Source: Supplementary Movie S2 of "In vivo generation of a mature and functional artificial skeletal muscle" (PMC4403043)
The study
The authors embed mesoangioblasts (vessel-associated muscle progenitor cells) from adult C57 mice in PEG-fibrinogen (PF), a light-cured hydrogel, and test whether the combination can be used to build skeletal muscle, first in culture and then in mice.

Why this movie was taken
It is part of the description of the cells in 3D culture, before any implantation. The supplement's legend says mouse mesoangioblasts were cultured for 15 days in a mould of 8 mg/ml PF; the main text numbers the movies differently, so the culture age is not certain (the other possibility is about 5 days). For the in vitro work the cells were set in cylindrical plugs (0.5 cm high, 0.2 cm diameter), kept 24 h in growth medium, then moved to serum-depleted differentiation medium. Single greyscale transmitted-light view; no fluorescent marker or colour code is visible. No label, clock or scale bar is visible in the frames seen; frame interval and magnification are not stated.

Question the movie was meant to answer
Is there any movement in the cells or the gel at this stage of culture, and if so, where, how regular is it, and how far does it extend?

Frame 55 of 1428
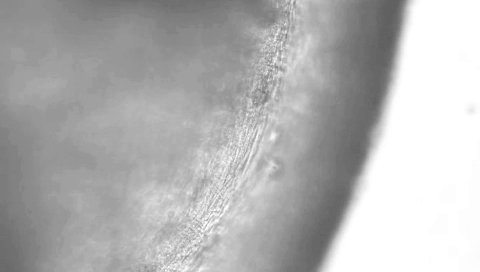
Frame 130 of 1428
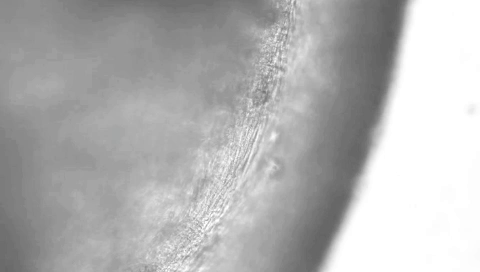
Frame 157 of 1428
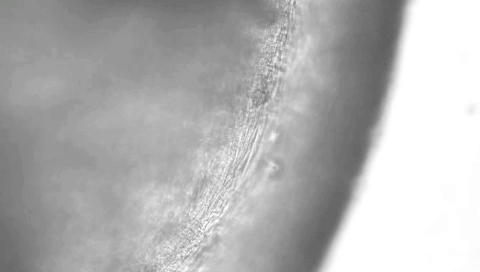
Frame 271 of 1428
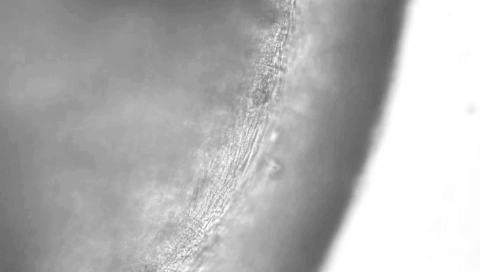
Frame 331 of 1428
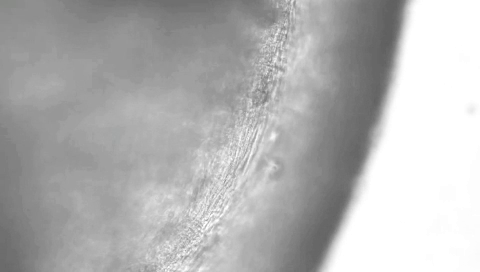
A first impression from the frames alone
The two contractile sources may not be independent: strong jerks often follow a band twitch by 12 to 24 frames, and no clear pair is closer than 12. From frames: outside the band's long silence, 9 of 14 strong jerks (52, 133, 310, 409, 487, 556, 1108, 1297, 1387) begin 12 to 24 frames after a clear local twitch (40, 121, 292, 397, 463, 535, 1090, 1282, 1366), three of them at exactly 12. None of the 19 clear local twitches lies within 11 frames of a strong onset on either side; only the doubtful shift near 1246 is closer (9 before 1255). Those follow windows cover roughly a quarter to a third of the active time, so about four hits would be expected by chance. This qualifies my notes, which called the sources separately excited. Inference: the band may trigger or prime a larger group by slow electrical, calcium or stretch coupling, or both may share a driver, with mutual refractoriness. Caveats: the window was chosen after seeing the times, numbers are small, sampling was every three frames, and strong jerks can hide local ones. Strong jerks continue without clear band twitches from 535 to 1090, so the band cannot be their only trigger.

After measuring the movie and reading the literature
Do small muscle twitches trigger whole-gel jerks? Unproven
In one movie of one lab-grown muscle plug, 9 of 14 big gel jerks came shortly after a small twitch of one fibre bundle, but this is only borderline once the choice of time window is allowed for, and jerks went on at the same rate when the bundle fell silent.

Two decisive tests were not possible: tracking every frame, and repeating in another plug. The window-corrected test that could be run did not reach significance (p about 0.05-0.10). What follows concerns one movie of one plug.

The plug contracts spontaneously in at least two ways. A patch in the middle of the aligned band twitches for a single sampled frame while the gel edge stays still (19 clear events). The whole visible gel also jerks, moving the edge by up to about 5 pixels (23 events, 14 while the band is active). The first reader's times are right: 9 of 14 jerks begin 12-24 frames after a clear twitch, against 3.8 expected, and none of the 19 twitches lies within 11 frames of a jerk.

Is this coupling? For it: with the window fixed, most shuffles give p below 0.01; the excess is present in both active parts; it is stronger before than after jerks (p=0.012); it survives adding weak twitches in the active parts (p 0.015-0.03); and small edge shifts tend the same way (7 of 15 against 4.2, p=0.08). Against it: the window was chosen after seeing the times, and scans give p from 0.05 to 0.5; 10 of 19 twitches are not followed; and jerks continue at 1.70 per 100 frames when the band is silent, against 1.62 and 1.46 around it. That last point leans against triggering without excluding it (P=0.08 under a trigger).

The gap around jerks is partly real. An artificial twitch added at jerk onset is recovered in only 6 of 23 cases, but in 22 of 23 six frames later. Counting weak shifts removes the gap before jerks but not after.

For two stretches the band beats like a clock (34.5 and 15 frames) and keeps its phase across jerks. Each stretch misses one beat beside a jerk; one is truly missing, the other may be hidden.

The best reading is several largely independent fibre groups in one elastic gel, with weak priming not excluded. Cause is untested. The other two culture movies opened show no separate local twitch train. The source passages read report spontaneous contraction of fibres and plug, without timing. Zone-by-zone contraction in an engineered bundle is known (PMC7202609), as is fast electrical coupling between cultured myotubes (PMC5095645). Left as new is only the timing relation, which is unproven.

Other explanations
1. Band primes or triggers the larger group by stretch or slow calcium (about 20%). For: lag excess in both halves, asymmetry, small margin shifts. Against: unchanged jerk rate in silence, 10 of 19 twitches not followed, omnibus p 0.05-0.10. Fast electrical spread fits poorly: 150-200 cm/s in cultured myotubes (PMC5095645) against perhaps 0.4-0.8 s here if playback is about 30 frames/s real time (assumed).
2. Mutual refractoriness or block (about 10%). For: 0 of 19 clear twitches within 11 frames (p 0.02-0.07 per side); the 1105 beat is truly missing. Against: pre-jerk gap lost when weak shifts count, omnibus deficit p above 0.9, poor visibility at jerk onset (6 of 23).
3. Elastic rebound giving later margin shifts: mean at most 0.12 +/- 0.05 px; may explain small margin shifts, not jerks up to 5 px (about 5%).
4. Shared driver such as stage knocks or medium flow (about 5%): twitches are local and clock-like for stretches, jerk intervals irregular (9-120 frames).
5. Codec or sampling artefact creating the events: rejected by coherent repeated maps.

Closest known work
Nearest: PMC7202609 (opened by keyword): human myobundles contract spontaneously in separate zones, not synchronously, attributed to lack of gap junctions. Same: independent zones in one engineered construct. Left as new: event timing between a local zone and whole-gel jerks, and clock-like local beating, in one movie.
PMC5095645 (opened by keyword): electrically coupled cultured rat myotubes, near-synchronous bursts; far faster than the lag here, 2D, electrical.
PMC3579757 (opened by keyword): contracting mesoangioblast myofibres in 8 mg/ml PF; no timing seen.
PMC7411013, PMC4039010, opened by keyword: nothing on coupling in the returned passages.
Seven searches returned no report of a local twitch preceding whole-construct jerks at a fixed lag; the search covers titles and abstracts only.

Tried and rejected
Drift, noise and background motion as the source of events: rejected. Fixed-window significance as sufficient proof: rejected (window scans p 0.05-0.50). 'No pair under 12' as a robust rule: rejected before jerks, still standing after jerks. Masking as the whole cause of the gap: not supported, since visibility is nearly full at +6 (22 of 23) and no clear twitch appears 3-9 frames before jerks. My earlier view that a hidden beat inside jerk onset would show: rejected by the injection test (6 of 23). Jerks resetting the band: not supported.

